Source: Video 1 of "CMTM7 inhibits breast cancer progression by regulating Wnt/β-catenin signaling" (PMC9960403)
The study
The authors ask what the protein CMTM7 does in breast cancer cells. They change its level in cultured human breast cancer lines and measure proliferation, migration and invasion, among other tests.

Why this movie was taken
It is the control-group recording of a single-cell time-lapse migration assay in MCF-7 cells, to be compared with a separate movie of MCF-7 cells made to overexpress CMTM7. Cells were seeded in 24-well plates and scanned on a PerkinElmer Operetta CLS high-content imager, once an hour for 14 h in total. It is a single panel. Cells appear grey to white on black; the paper does not state the imaging mode or any dye. The software identified cells and their trajectories automatically: coloured outlines mark detected cells and coloured lines or arrows mark tracks. The colours are not explained and probably only tell cells apart. Overlays are already present in the first frame. No clock or scale bar is visible in the frames supplied, and no scale is given.

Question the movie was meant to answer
How do individual control cells move over the recording, how far and how fast?

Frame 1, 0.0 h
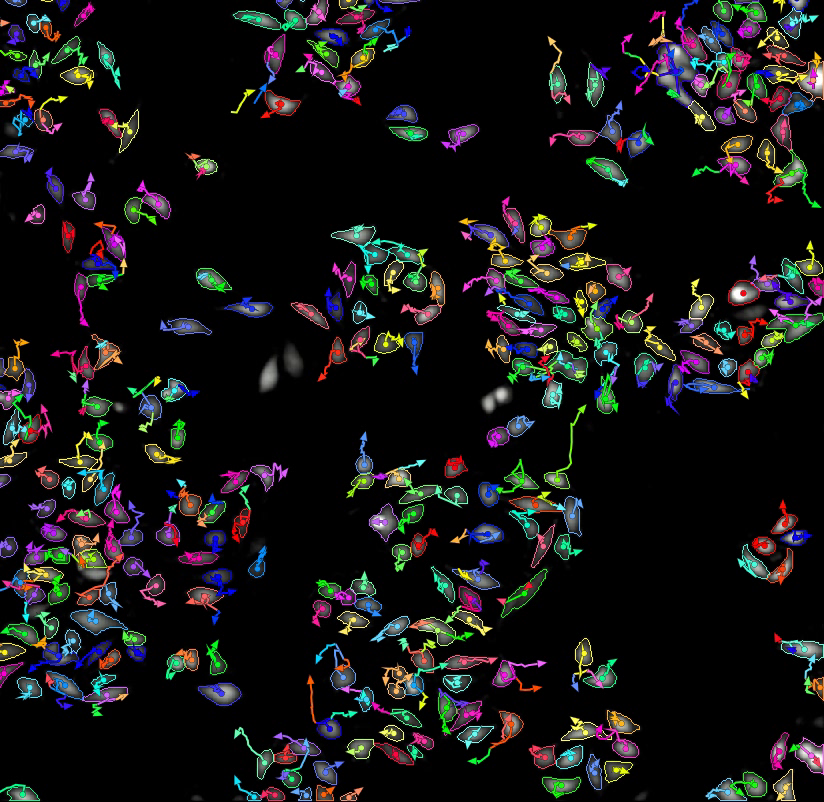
These are control MCF-7 cells, a luminal, oestrogen-receptor-positive breast cancer line. In other work, MCF-7 cells keep E-cadherin junctions and grow as cohesive islands. To move, each cell has to push out actin-driven protrusions, grip the substrate through integrins and pull up its rear, while junctions to its neighbours hold it back. CMTM7 is a four-pass membrane protein of the MARVEL family, and in other cancers it has been linked to EGFR internalisation and reduced growth signalling. This movie sets the baseline: how far and how fast cells move without added CMTM7.

The population is subconfluent, with loose islands, a few scattered single cells and open substrate between them, so many island-edge cells have room to advance. Most cells are oval or spindle-shaped, which suggests they are attached and spread, though the faint signal may miss thin lamellipodia. A few bright, compact cells, including a close untracked pair below the densest island, could be rounding for division, newly divided or loosening from the plate.

Because the tracks are already drawn at time zero, they probably show the movement to come. Most are short and kinked and point in varied directions, suggesting weakly directed wandering. Some outlines carry two tracks, possibly future daughters or merged neighbours.

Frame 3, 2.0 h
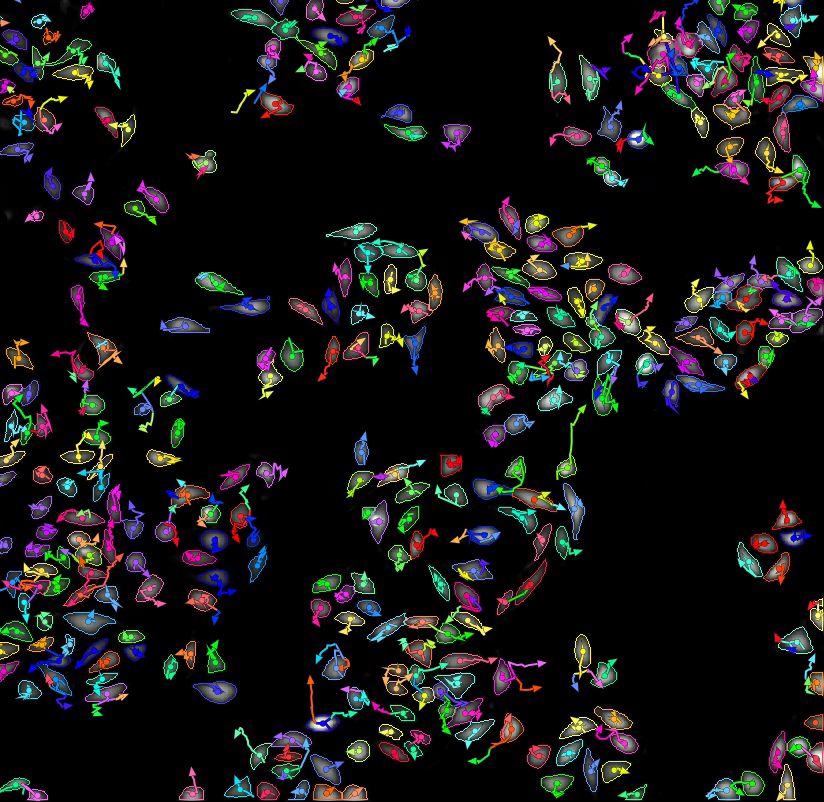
The MCF-7 cells are dividing and respreading faster than they are travelling. Most keep their neighbours and move less than a body length in 2 h, as expected if junctions and frequent changes of direction limit net migration.

The compact pair below the densest island has widened and dimmed by 1 h. This favours newly divided daughters re-attaching over cells loosening, although one outline still encloses both. One isolated spindle cell is replaced by two small, bright cells between 1 and 2 h, probably a division whose rounding fell between hourly scans. Two other cells become bright and compact by 2 h; each carries two diverging tracks, so they are probably rounding to divide. In mitosis, cells dismantle most focal adhesions and stiffen their cortex, which pauses crawling.

The cell with the long track above the lower island has begun to move along it, supporting the view that tracks show future paths. Daughter separation may therefore add displacement that is not true migration.

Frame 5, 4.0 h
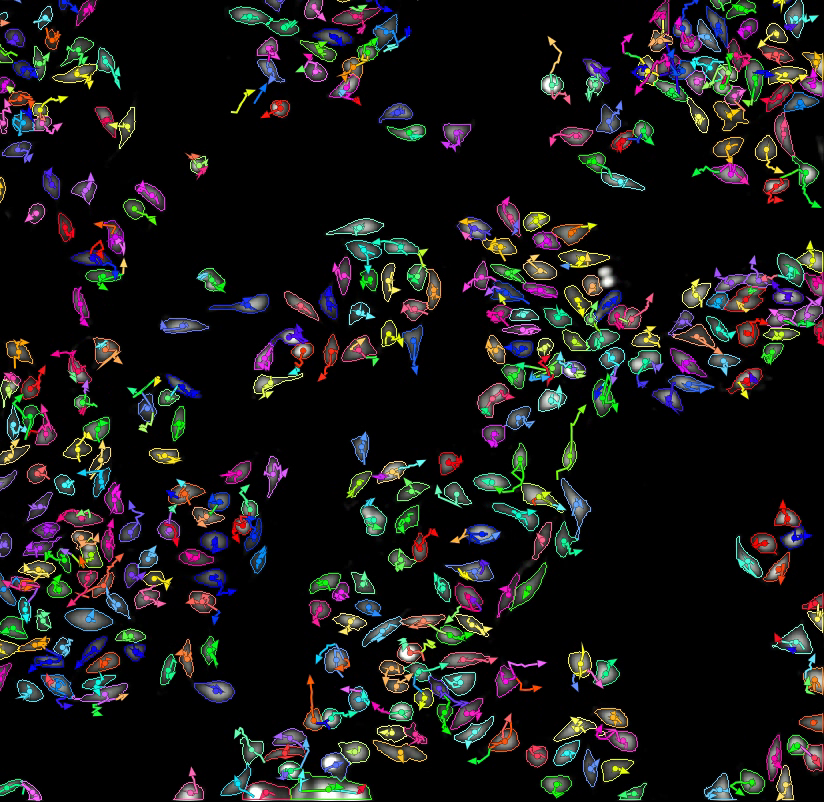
The MCF-7 cells keep dividing, and the sequence is now visible. Both cells that were rounded at 2 h have become pairs by 3 h, confirming mitosis. A spread cell beside the ring-like island rounds at 3 h and is two bodies at 4 h, so rounding and splitting take about 1-2 h. The isolated daughters born by 2 h have already lengthened into spindles, probably as new integrin adhesions re-form.

Most other cells keep their neighbours and barely advance. The long-track cell instead elongates along its path as it moves, suggesting a polarised front and rear.

A curved cell resolves into two spread neighbours without visible rounding, so some double tracks probably reflect merged outlines. In the densest island, a spread cell is replaced at 4 h by two very bright, untracked bodies: probably division, though death is possible. The huge saturated object at the lower edge is probably not a single cell, so its track should not count as migration.

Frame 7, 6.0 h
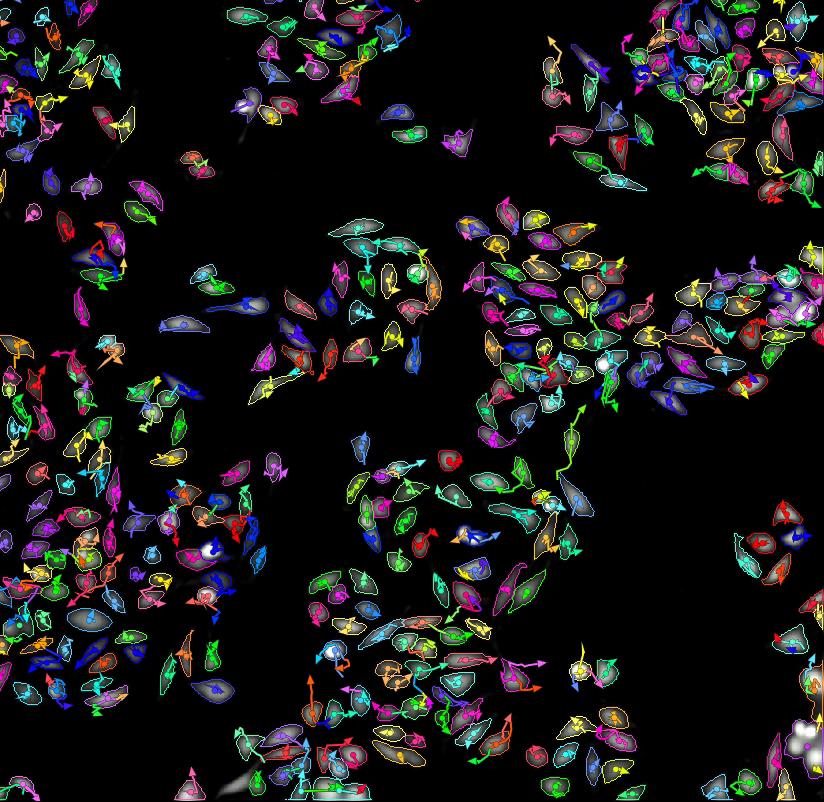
Division continues to reshape this control population more than migration does. Beside the lower island's edge, one spread cell rounds at 5 h and is two small bodies by 6 h. Two isolated cells, already compact at 4 h, also split, and their daughters dim and flatten, probably as integrin adhesions re-form. Several other cells are newly bright and round at 6 h, including one in the ring-like island, probably entering mitosis.

The two brilliant bodies in the densest island dim and flatten after 4 h, favouring re-spreading daughters over death. A cell below the small group at the top edge rounds at 4 h; a broad body covers its place at 5 h and resolves into four by 6 h. Two are probably its daughters, but others lie on substrate that was empty at 4 h, so loose cells probably settle here too.

Most interphase cells stay beside the same neighbours. The long-track cell is the exception: it stays elongated and advances about a third of its length per hour, suggesting a stable front and rear. Near the lower corner, bright bodies share one outline with cells already present at 5 h. A close bright pair among them is probably one of those cells dividing.

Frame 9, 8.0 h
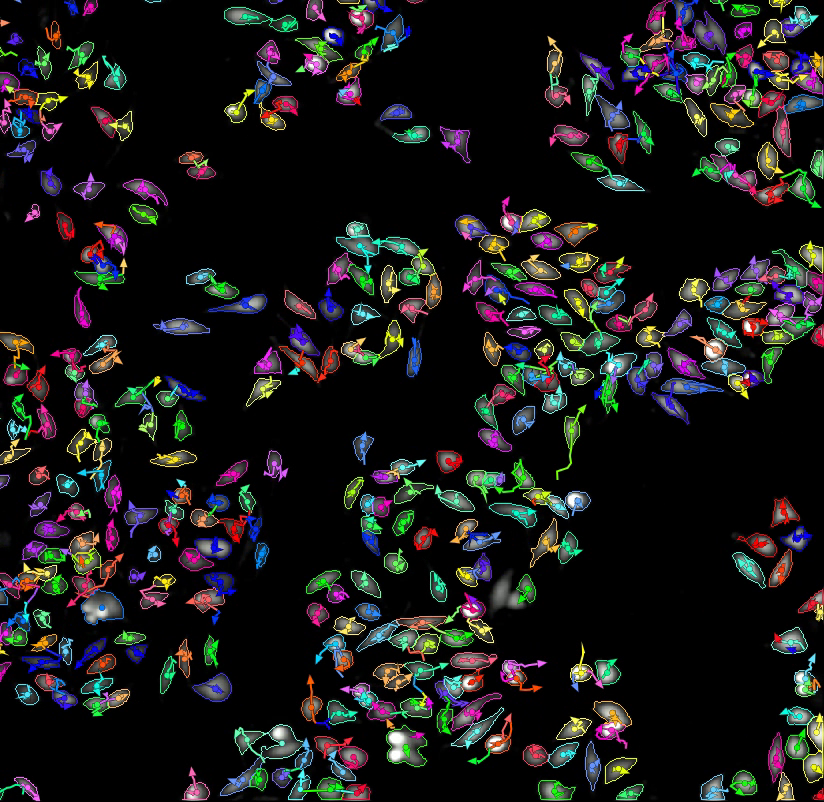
Proliferation still outpaces migration in these control MCF-7 cells. The bright cell in the ring-like island has become two spread neighbours, confirming that it was in mitosis, and a second cell in that island rounds at 7 h and splits by 8 h. An isolated, spread cell carrying two tracks is two small bright bodies by 8 h, its rounding missed between scans. Beside the open gap, a spindle cell draws itself into a bright ball within an hour, probably entering mitosis, and a spread cell on the outer rim of the ring-like island does the same. Timing varies: one isolated cell stays round at 6, 7 and 8 h, so my 1-2 h estimate does not fit every cell, perhaps because of a mitotic delay.

Most interphase cells barely move. The small isolated cluster holds its arrangement despite free space on all sides, so crowding alone cannot explain the slow migration. The long-track cell advances by about half its length.

The lower-corner clump resolves into four attached cells where three stood at 5 h, which supports a division. At 7 h two bright lobes replace one of two adjacent spindle cells; by 8 h its neighbour persists beside two small, dim bodies, so that cell has probably divided too. Dividing cells that share an outline with a neighbour confuse the tracker.

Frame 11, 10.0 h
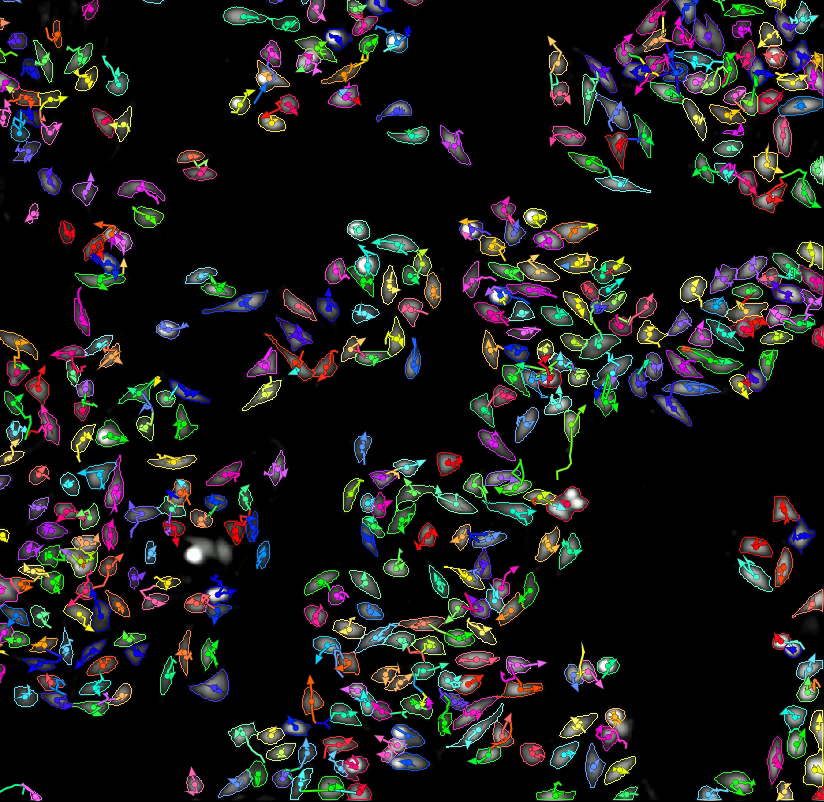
The control MCF-7 cells go on dividing in place while interphase cells hardly travel. A round cell at the lower edge of the right-hand island becomes two spread neighbours by 9 h, and two compact cells in the lower island, each with diverging tracks, give flattened pairs by 10 h. The isolated cell that was round from 6 to 8 h splits at 9 h, so its mitosis was slow but successful. Daughters evidently re-adhere beside each other.

The second of the two adjacent spindle cells is two bright lobes at 9 h, and by 10 h four small attached cells lie where two spindles lay at 6 h: both have probably divided in turn. The bright bodies at the lower edge likewise become small, attached cells by 10 h, including a close pair. The ball beside the open gap first shares an outline with its neighbour, then shows two bright lobes and a dimmer third, as expected of a dividing cell beside that neighbour. In the left-hand island, one of two adjacent cells is a brilliant ball by 10 h, probably entering mitosis.

A ring-island cell rounds at 9 h and an isolated spindle cell nearby by 10 h. The rim cell of that island has stayed round since 8 h without splitting.

The long-track cell has almost stalled, and the small isolated cluster keeps its arrangement.

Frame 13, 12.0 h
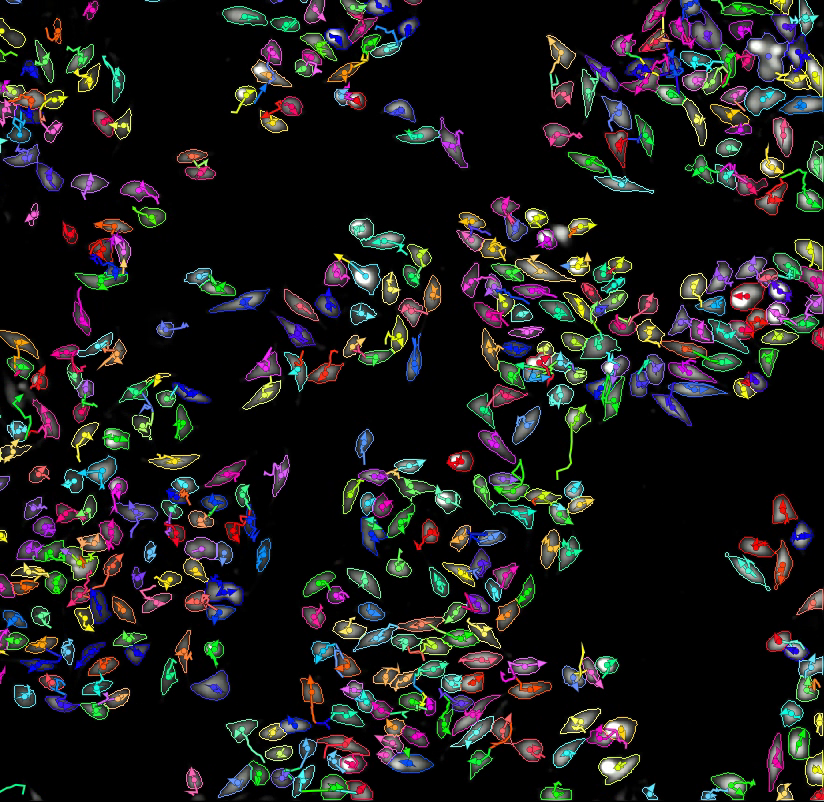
The control MCF-7 cells still turn over faster than they travel, but more of them now round up without splitting. In the densest island, a bright, compact cell becomes two bodies by 11 h, which flatten apart by 12 h, as expected of daughters re-adhering. The three-lobed body beside the open gap resolves into three small, flat cells: the two daughters and the neighbour that shared their outline. In the left-hand island, the brilliant ball and its neighbour become one broad body and then three attached outlines, so this too is probably a division.

The bright ring-island cell has not split; from 11 h its outline joins that of the spread cell beneath it, which gives the pointed shape. That cell, the rim cell above it and several elsewhere have now been round for at least 2-4 h. In the right-hand island, three close neighbours turn bright and compact by 12 h. Very bright bodies have risen from about 1% of the population at the start to about 6%. Mitotic delay, weakened adhesion or early death could each produce this.

The long-track cell moves a little further, then shortens and brightens by 12 h. It may be retracting its rear or beginning to round. Two cells below it turn compact and bright. The small isolated cluster keeps its arrangement. The bright bodies in the upper right-hand island include cells that were already compact at 10-11 h, so drifting cells are not needed to explain them.

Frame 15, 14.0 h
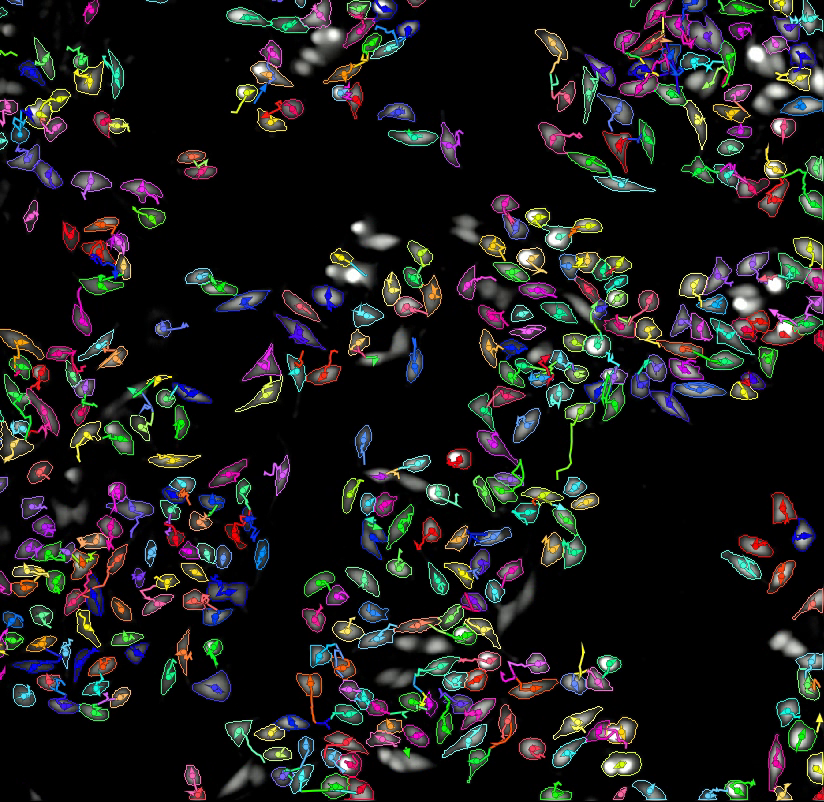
The control MCF-7 cells end the recording with little net migration and many rounded cells that have not split. In the densest island, one spread cell rounds by 13 h and another by 14 h. Near the lower right of the lower island, one of two adjacent spread cells is a bright ball at 12 h and the other rounds at 13 h. The two-lobed body at 14 h is therefore probably two rounded neighbours, not one cell in late division.

The bright ring-island cell is still a single ball; the second compact body beside it is a neighbour that rounded at 13 h. At least six cells that rounded between 8 and 10 h remain single and round at 14 h, and the three in the right-hand island have not visibly split. Cells that rounded early in the recording usually split within 1-2 h, so mitotic delay, poor adhesion or dying cells now seem likely, though no nuclear or death marker was imaged.

The long-track cell advances only about a third of its length and spreads again by 14 h, so its shortening was a pause or rear retraction rather than mitotic rounding. The small isolated cluster is arranged as before. Many cells lack outlines at 14 h but remain visible, so the tracker dropped them; the population has not suddenly detached. Overall, motility is low and weakly directed.

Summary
Control MCF-7 cells divide and re-adhere locally more conspicuously than they migrate. In other work, E-cadherin junctions hold these luminal cells in islands, and crawling requires protrusion, integrin adhesion and rear retraction. Division requires weaker adhesion and a stiffer cortex, which fits the rounding, splitting and re-flattening seen here. No molecule was imaged, so these mechanisms are inferred.

Divisions appear from 1-2 h onward, and detected bodies rise by about a third in 14 h. Early rounders usually split within 1-2 h and daughters flatten beside each other: an isolated cell that is compact at 4 h is two adjacent cells from 6 to 14 h. Most bright clumps are dividing cells sharing an outline with neighbours: two adjacent spindle cells at 6 h become four attached cells by 10 h. One group near the top edge gains bodies on empty substrate at 5 h, probably settling loose cells. From about 8 h rounding outlasts splitting: very bright bodies rise from about 1% to 8%, and several cells stay round for 4-6 h. Many visible cells lose their outlines by 14 h, which indicates tracking failure rather than mass detachment.

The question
Largely answered in relative units. In 71 cells that could be followed for 14 h without division or loss, median net displacement is about 0.6 body lengths, and about 89% end within one. The median hourly step is near 0.12 body lengths, including measurement jitter, and net displacement is about 40% of path length, so movement is slow and weakly directed. The long-track cell above the lower island is an exception: it travels two and a half to three body lengths, about three-quarters of it by 8 h, stalls around 9-11 h, then creeps on. Its arrival at the end of its drawn path confirms that the tracks at 0 h show future movement. Without a scale, true speeds cannot be given. Division, merged outlines and lost tracks distort displacements, and cells that can be followed throughout may be the quieter ones. This control alone cannot show what CMTM7 does.

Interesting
1. Isolated sister cells stay together. Two pairs present at 8 h remain adjacent at 14 h despite open substrate, suggesting rapid junction re-formation or simply low motility. It is not a rule: after a division at 3 h on the lower island's left edge, one daughter crawls steadily about one and a half body lengths away by 14 h. Image E-cadherin live and block it.

2. Late rounded cells do not visibly divide. At least six that round at 8-10 h, including two in the ring-like island, are still single and round at 14 h; the isolated spindle cell left of that island rounds at 10 h and is small and dim by 14 h. Mitotic delay, poor adhesion, death or stress from imaging are all possible. Bright bodies also accumulate late in the CMTM7-overexpression movie, so a shared culture or imaging cause is plausible. I am sure of the rounding, unsure of its cause. Image H2B and a caspase reporter every few minutes, with a well scanned only at the end.

3. The small isolated cluster keeps five cells and shows no evident division. MCF-7 cells cycle in about 20-22 h in other work (PMC2747574). If about a third of cells divide in 14 h, as the rise in numbers suggests, five independent cells would all skip division roughly one time in eight, so chance is enough and quiescence is only a guess. Follow many clusters with a FUCCI reporter for several days.

